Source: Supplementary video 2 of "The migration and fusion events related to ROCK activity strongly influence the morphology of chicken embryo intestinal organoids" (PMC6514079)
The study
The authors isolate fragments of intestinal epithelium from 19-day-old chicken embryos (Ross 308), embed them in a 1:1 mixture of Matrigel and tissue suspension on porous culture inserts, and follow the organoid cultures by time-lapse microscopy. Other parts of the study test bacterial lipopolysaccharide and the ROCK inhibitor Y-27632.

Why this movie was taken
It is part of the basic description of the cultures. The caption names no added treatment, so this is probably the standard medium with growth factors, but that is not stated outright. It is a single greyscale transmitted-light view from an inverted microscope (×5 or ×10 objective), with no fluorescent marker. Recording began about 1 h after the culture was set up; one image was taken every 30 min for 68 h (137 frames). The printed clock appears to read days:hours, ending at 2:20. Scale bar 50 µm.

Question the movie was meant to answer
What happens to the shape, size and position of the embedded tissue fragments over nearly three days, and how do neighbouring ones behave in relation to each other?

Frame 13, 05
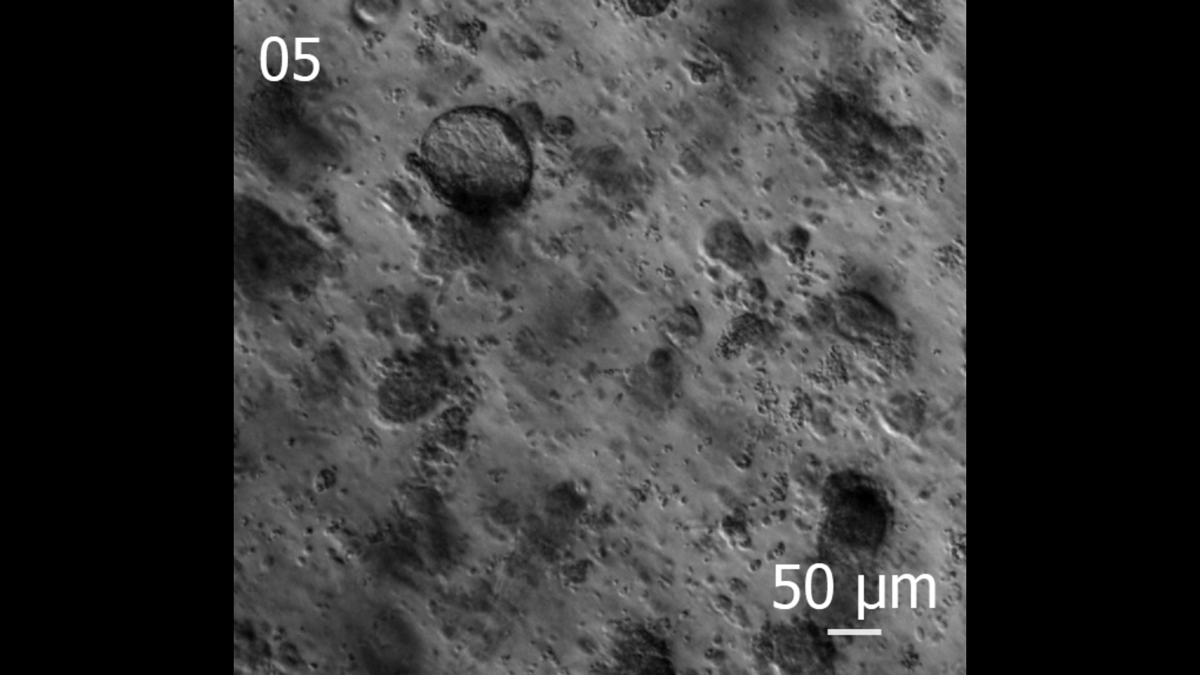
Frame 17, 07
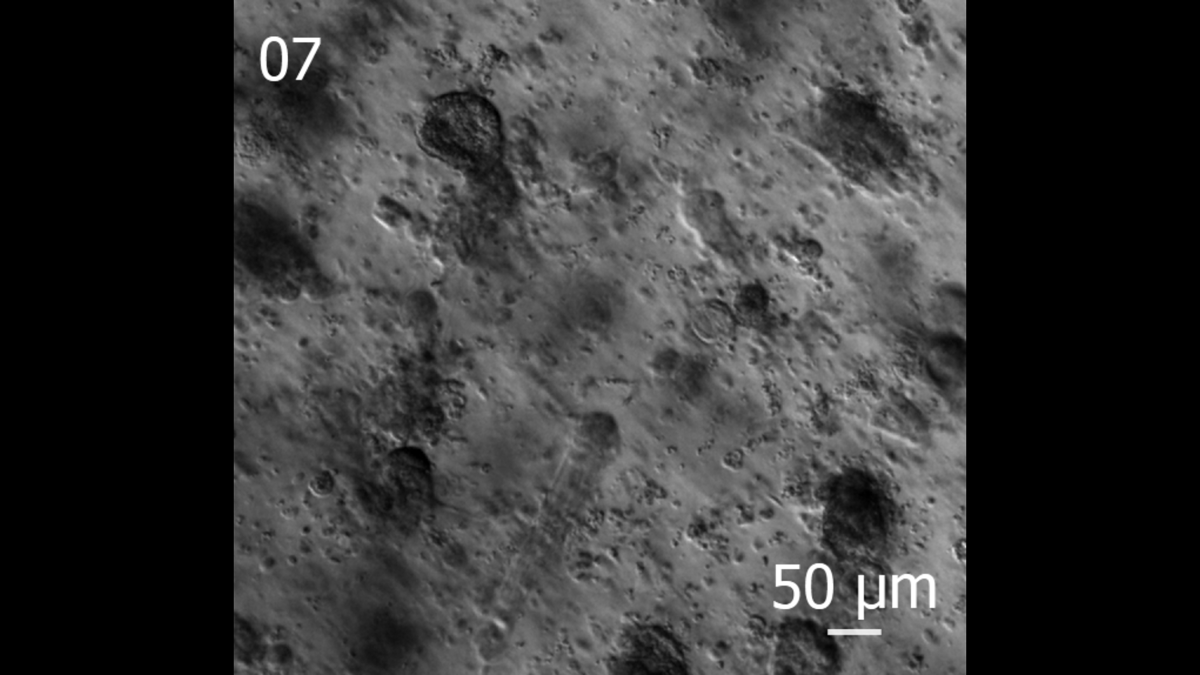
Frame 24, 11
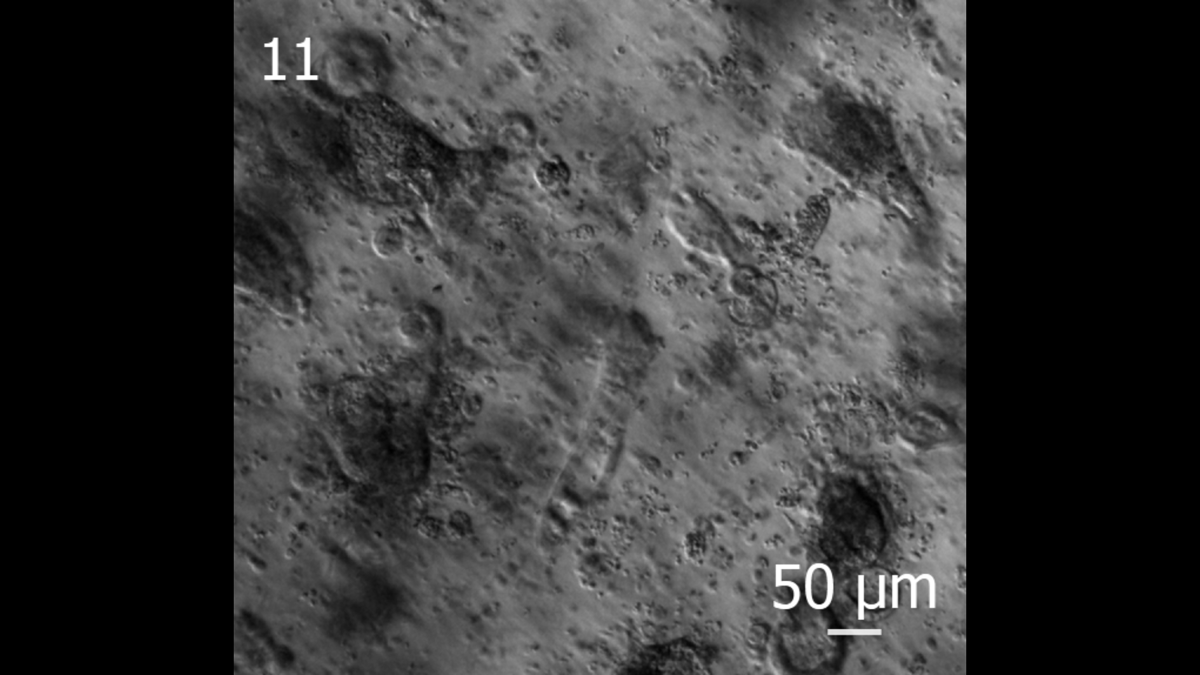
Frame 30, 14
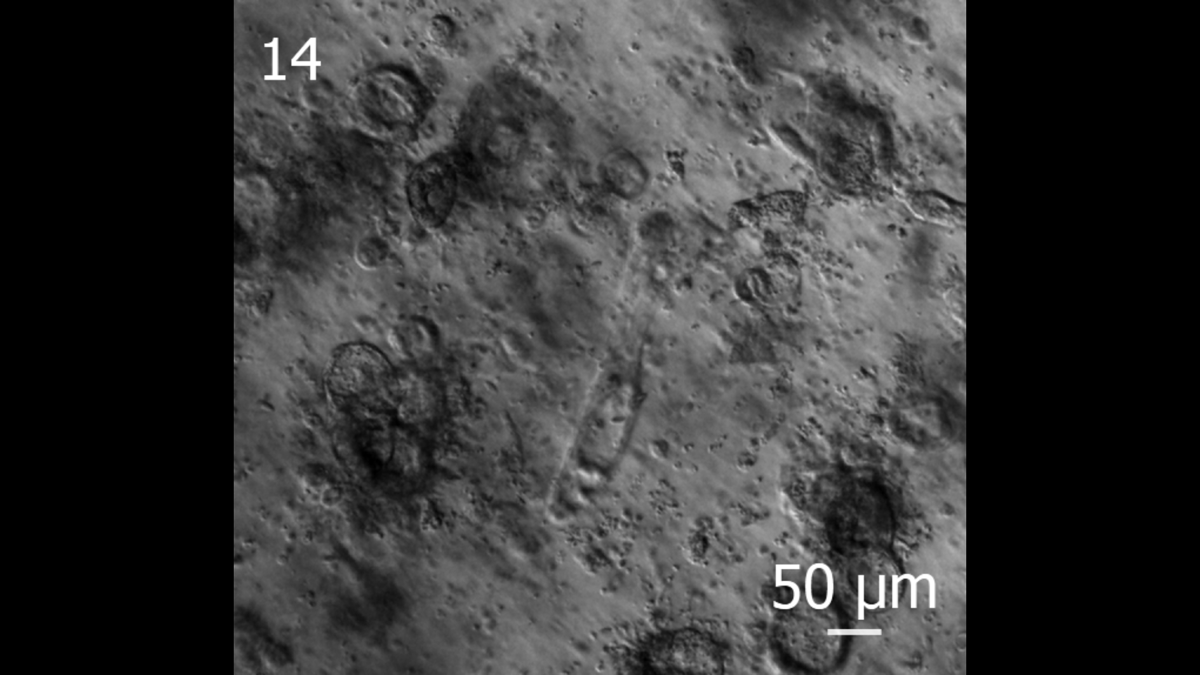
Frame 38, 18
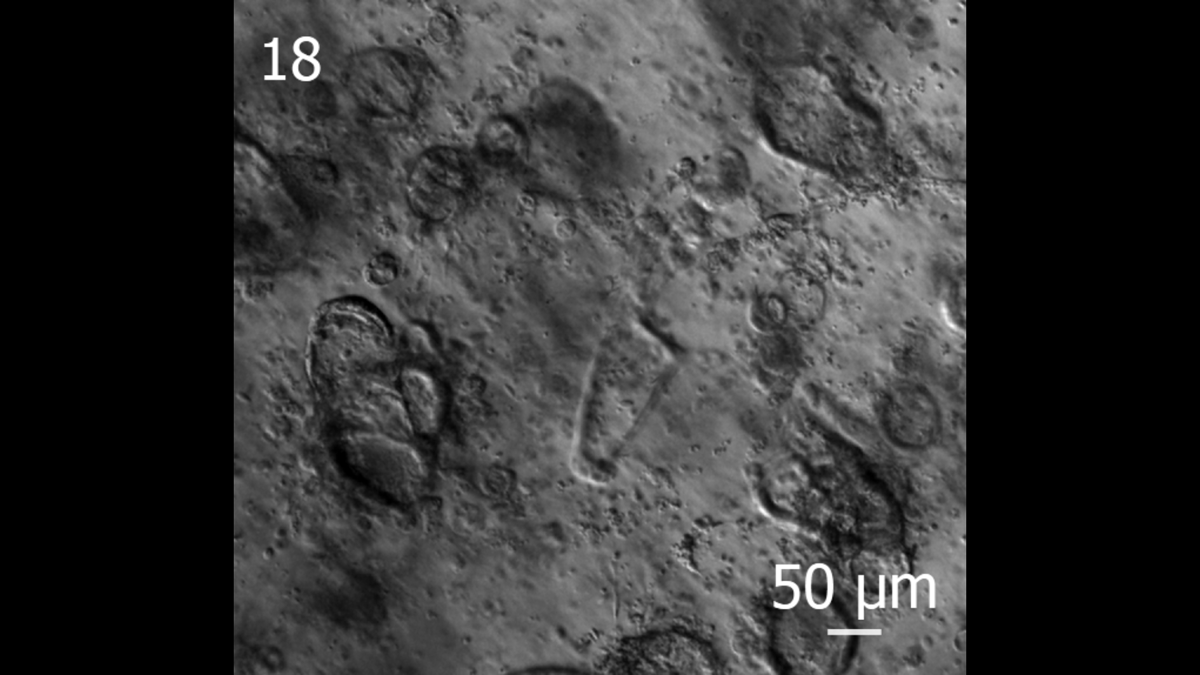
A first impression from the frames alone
A moving cluster leaves a parallel-sided sleeve that becomes a closed pocket. Seen: a streak behind the cluster at about 06 to 07 becomes a pale path with two parallel edges and a capsule-like body inside by 11 to 14, extends over 250 µm, then shortens near 17 into a tight-cornered pocket that later shares walls with the network. Inference: tissue may be spun out as a tube and then cut loose as a new lumen, a way to make an organoid without an initial compact fragment. A gel channel that neighbouring epithelium later lined is also possible. The notes described the events; whether the pocket is a new lumen formed by pulling remains unexplained.

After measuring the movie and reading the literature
Migrating gut fragment stretches, hollows and rounds up
In one chick gut-lining fragment, the apparent trail was the crawling tissue itself: its tail followed its front through the gel while it hollowed out, and the source paper already outlines this organoid.

What cannot be tested comes first: there is no cell or matrix label, one focal plane, and one such object in this movie. Whether the body is epithelium, whether the compartments are true lumens and what drives the motion are inferred.

The first reader saw a pale, parallel-sided path behind a moving cluster and asked whether tissue was spun out as a tube and cut loose as a new lumen. The shapes are real. A compact dark mass crosses the lower centre of the field, a straight-sided body stretches behind it, bright compartments are clear from about frames 22-25, and a cornered pocket is present by frames 37-39.

The word 'leaves' is wrong for this object. Along a straightened path the front advances about 370 µm in 10 h, 37 µm/h. The striped rear also advances, about 196 µm between frames 16 and 28, 33 µm/h, while flanking gel grain hardly moves. A deposited sleeve would keep its rear in place. Edge contrast falls behind the rear, although debris made the earlier baseline noisy, so that test is weak. Nor does an organoid arise without a starting fragment: the authors outline one at time 0.

Part of the reader's idea survives. At frames 26-28 the dark leading mass runs ahead of the hollow body. The rear then slips back about 51 µm in 2 h against nearly still gel, before the body advances again to meet small vesicles beside the upper-right organoid. A faint double strand spans the gap, so a true split is not shown. Mammary cohorts in collagen also alternate extension and retraction (PMC4499882), which is a resemblance only.

In video 1 an elongated organoid likewise draws its rear forward, read by eye, and a second tube parts from a stationary sphere. Neither shows the recoil. Videos 3 and 4 gave no clear repeat, but were not tracked.

The source paper already presents the main story. Fig. 1b outlines this same object in red as one organoid that elongates, gains lumens and fuses with neighbours, and the text says moving organoids are often elongated and that migration is independent of lumen formation. What remains unreported is small: this object's front and rear speeds, above the quoted 10-20 µm/h, the parting of its head, and one recoil. I score it as in the source paper.

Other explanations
(a) Empty gel channel later lined by neighbours: about 5%. For: pale, straight, parallel edges; no matrix or cell label. Against: rear plug advances and edge contrast falls behind it (weak because the pre-arrival baseline was noisy).
(b) Tube spun from the cluster and pinched off as an extra pocket: about 20% in the weak sense that head and body truly separate; this overlaps the main account because the body still travels. For: parting and recoil in 1 of 1 object. Against: a faint double strand remains; the authors' 17 h outline includes a thin neck; a fragment is outlined from time 0, so there was an initial compact fragment.
(c) Separate organoid rising into focus: about 5%. For: body sharpens at f21-25 in a single focal plane. Against: rear plug present in every frame f16-28.
(d) Drift or repeated frames: about 1%.

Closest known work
Nearest: PMC6514079 (opened): same object, with migration, elongation, lumen and fusion shown. Left as new: only the front/rear speeds, the parting of head and body, and one recoil, in one object.
PMC4499882 (opened at passages): mammary cohorts in collagen alternate extension and retraction while pulling on the matrix; similar stop-and-recoil, but another tissue and gel, with force-related measurements.
PMC4149355 (opened at passages): MDCK sheets migrate collectively and fold into a lumen; by folding, not a travelling rod.
PMC12714399 (not opened, abstract only): rotational migration gives acini, invasive migration gives ducts.
PMC6021282 (not opened, abstract only): chicken embryo organoids in hanging drops.

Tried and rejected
Correlation tracking of the rear plug aliased on the stripe period and was replaced by cross-striation energy with a flanking-gel threshold. Loss of edge contrast behind the rear was run as a test of a lasting channel; the fall is clear but the pre-arrival baseline is noisy, so it counts as weak. Constant edge position was set aside: a rod sliding along its axis gives the same edges. The centre tube of video 1 was considered as a repeat of trail-becomes-pocket and rejected: it extends downwards from a sphere that has stopped, off that sphere's arrival path, before parting at about f38-39.

